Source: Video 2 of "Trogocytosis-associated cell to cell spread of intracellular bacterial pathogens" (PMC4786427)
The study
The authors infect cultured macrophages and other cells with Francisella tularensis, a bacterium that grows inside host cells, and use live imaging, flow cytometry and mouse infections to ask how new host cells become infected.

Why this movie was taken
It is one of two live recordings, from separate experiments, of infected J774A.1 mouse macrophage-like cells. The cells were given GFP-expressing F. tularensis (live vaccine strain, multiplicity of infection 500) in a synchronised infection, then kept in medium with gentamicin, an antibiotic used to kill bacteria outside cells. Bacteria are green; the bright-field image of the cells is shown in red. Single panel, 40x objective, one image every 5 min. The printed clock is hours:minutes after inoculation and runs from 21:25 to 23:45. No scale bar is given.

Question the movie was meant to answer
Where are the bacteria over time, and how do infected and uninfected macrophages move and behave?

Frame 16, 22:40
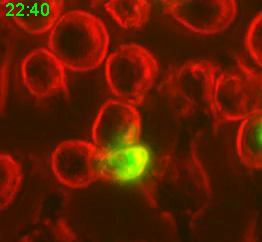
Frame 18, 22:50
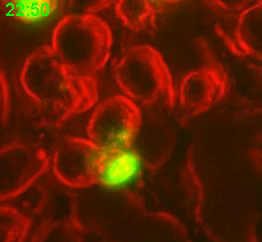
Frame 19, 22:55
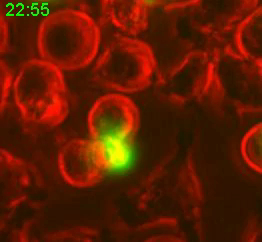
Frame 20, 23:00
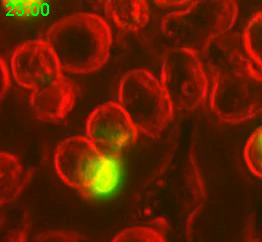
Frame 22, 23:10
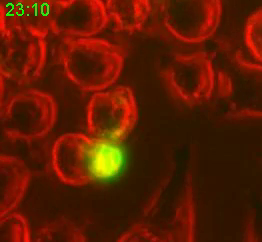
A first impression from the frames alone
Two neighbours of one motile, heavily infected host keep small GFP patches after it leaves. Seen: a GFP tongue enters the central macrophage's outline at 22:40. Patchy GFP remains at 23:20 and 23:30, when the host is clear of that cell. The left macrophage keeps a spot and a streak at 23:35-23:45 while clear of the host. Earlier overlaps at 22:00 and 22:20 left nothing. Inference: bacteria moved with a piece of living donor. This is probably what the study set out to find, so its interest lies in strength of evidence more than novelty. Surface-attached fragments and identity errors across 5-min gaps remain possible.

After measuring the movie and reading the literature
Infected macrophage leaves bacteria in two neighbours
After long contact with one heavily infected macrophage, two previously dark neighbours each kept a small patch of green bacterial signal when it moved off, which is the bacterial transfer that the authors report.

The movie cannot show whether the bacteria are inside the recipients, wrapped in donor membrane or alive: it has one focal plane and no membrane or viability dye. There is also no no-contact control. What it does show is retention of green signal by 2 of 2 followed neighbours of one donor.

At 22:25 both neighbours were close to dark, with 95th-percentile green of 9-11 grey levels above background, slightly above the 4 of distant dark cells. A donor lobe then projected into the central cell's outline at 22:40-22:50. When the donor was clear, at 23:20, 23:30, 23:40 and 23:45, the central cell read 55-64 and the signal between patch and donor fell to 15-29% of the patch peak. The left cell read 41-52 at 23:35-23:45, with a saddle of 14-30%.

New controls support this. Moving or shrinking the circles leaves every recipient value above the greatest value found at the same distance from the donor elsewhere, in 7 of 7 cell-frames, although one of these had a single control circle.

Several measurements limit the claim. The left cell's green is continuous with the donor at 23:20 and 23:30, and at 23:35 lies near its rim. The central cell's summed green dips at 23:10-23:15, and the donor recontacts it at 23:25 and about 23:35, so transfers cannot be counted. A third cell at upper left shows faint green with no visible contact with this donor, though another bright cell is near. Two drift tests failed.

Video 1 repeats the pattern in 2 of 2 neighbours, but both movies were selected by the authors.

Contact-associated transfer is the best explanation; a surface-held fragment is the main rival. The paper's assays on other cultures supply contact dependence and viability, and extracellular bacteria were too few to explain new infections there.

From 23:20 the donor takes 5 of 6 steps above 40 px, against 1 of 20 before, and blurs. It may be crawling over cells or coming loose. Video 1's donor also leaves abruptly, which favours ordinary migration, so I lowered the detachment reading.

The nearest known paper is the source itself: the Video 2 caption states this event and Fig 1A shows its equivalent. Later work places acquired bacteria in double-membrane vacuoles. Nothing about the transfer is new; only the donor's late blur is undiscussed in the text searched, as a single case. Interest is low.

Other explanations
1. Fragment or bacteria on, under or over the recipient surface: about 15%. For: no depth; left patch near the rim at 23:35. Against: patches stay with the cells and the central one spreads as a crescent round a dark centre. 2. Recipients already infected: about 2%; they were at dark-cell level in the frames measured before contact. 3. Identity swap: about 5% for the left cell, which hardly moves; about 12% for the central cell before 22:25, less afterwards. 4. Donor halo: under 3% for the separated patches, since same-distance circles never exceeded 16.1 against 42 or more (central), or 7.4 against 20 or more (left); it may explain part of the 23:20 arc. 5. Uptake of free bacteria: about 4%. For: Fig 1 supp 1A shows some extracellular bacteria at 18-24 h in antibiotic-free medium, and a third faint cell has no visible contact. Against: gentamicin here, and gains at contact sites. 6. Donor coming loose or riding over cells after 23:20 rather than crawling: about 30%. For: 5 of 6 later steps exceed 40 px against 1 of 20 earlier, with blurring. Against: in Video 1 the donor also leaves abruptly and is still moving between cells for 20 min, which fits ordinary migration; late centroids in Video 2 include recipient light.

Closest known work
Nearest: PMC4786427 (opened; source paper): same movie, same event, same claim; nothing about the transfer is left as new. PMC6499538 (passages opened, Steele 2019): same bacterium and contact transfer, with acquired bacteria in double-membrane vacuoles and the name merocytophagy; this movie cannot show the compartment. PMC12043706 (passages opened, 2025): contact-dependent dye transfer raised by several bacteria, by population assays. PMC4786409 (passages opened, Insight): summarises the source result. PMC1988836 (not opened; search listing only): time-lapse cell-to-cell spread of Cryptococcus in macrophages.

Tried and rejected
GFP budget between donor and recipients: rejected, the donor is saturated (up to 316 pixels), later defocused, and local total varies from 273 to 340 k. Stage drift: phase correlation gave inconsistent shifts and template matching ran to its search limit in many intervals, so drift is not measured; the left macrophage stays nearly in place. The 23:20 arc and 23:30 signal as proof for the left cell: rejected, continuous with the donor. Growth in recipients: follow-up too short. Counting separate transfers to the central cell: impossible with recontacts. The third faint cell as another transfer: source of its green not visible.

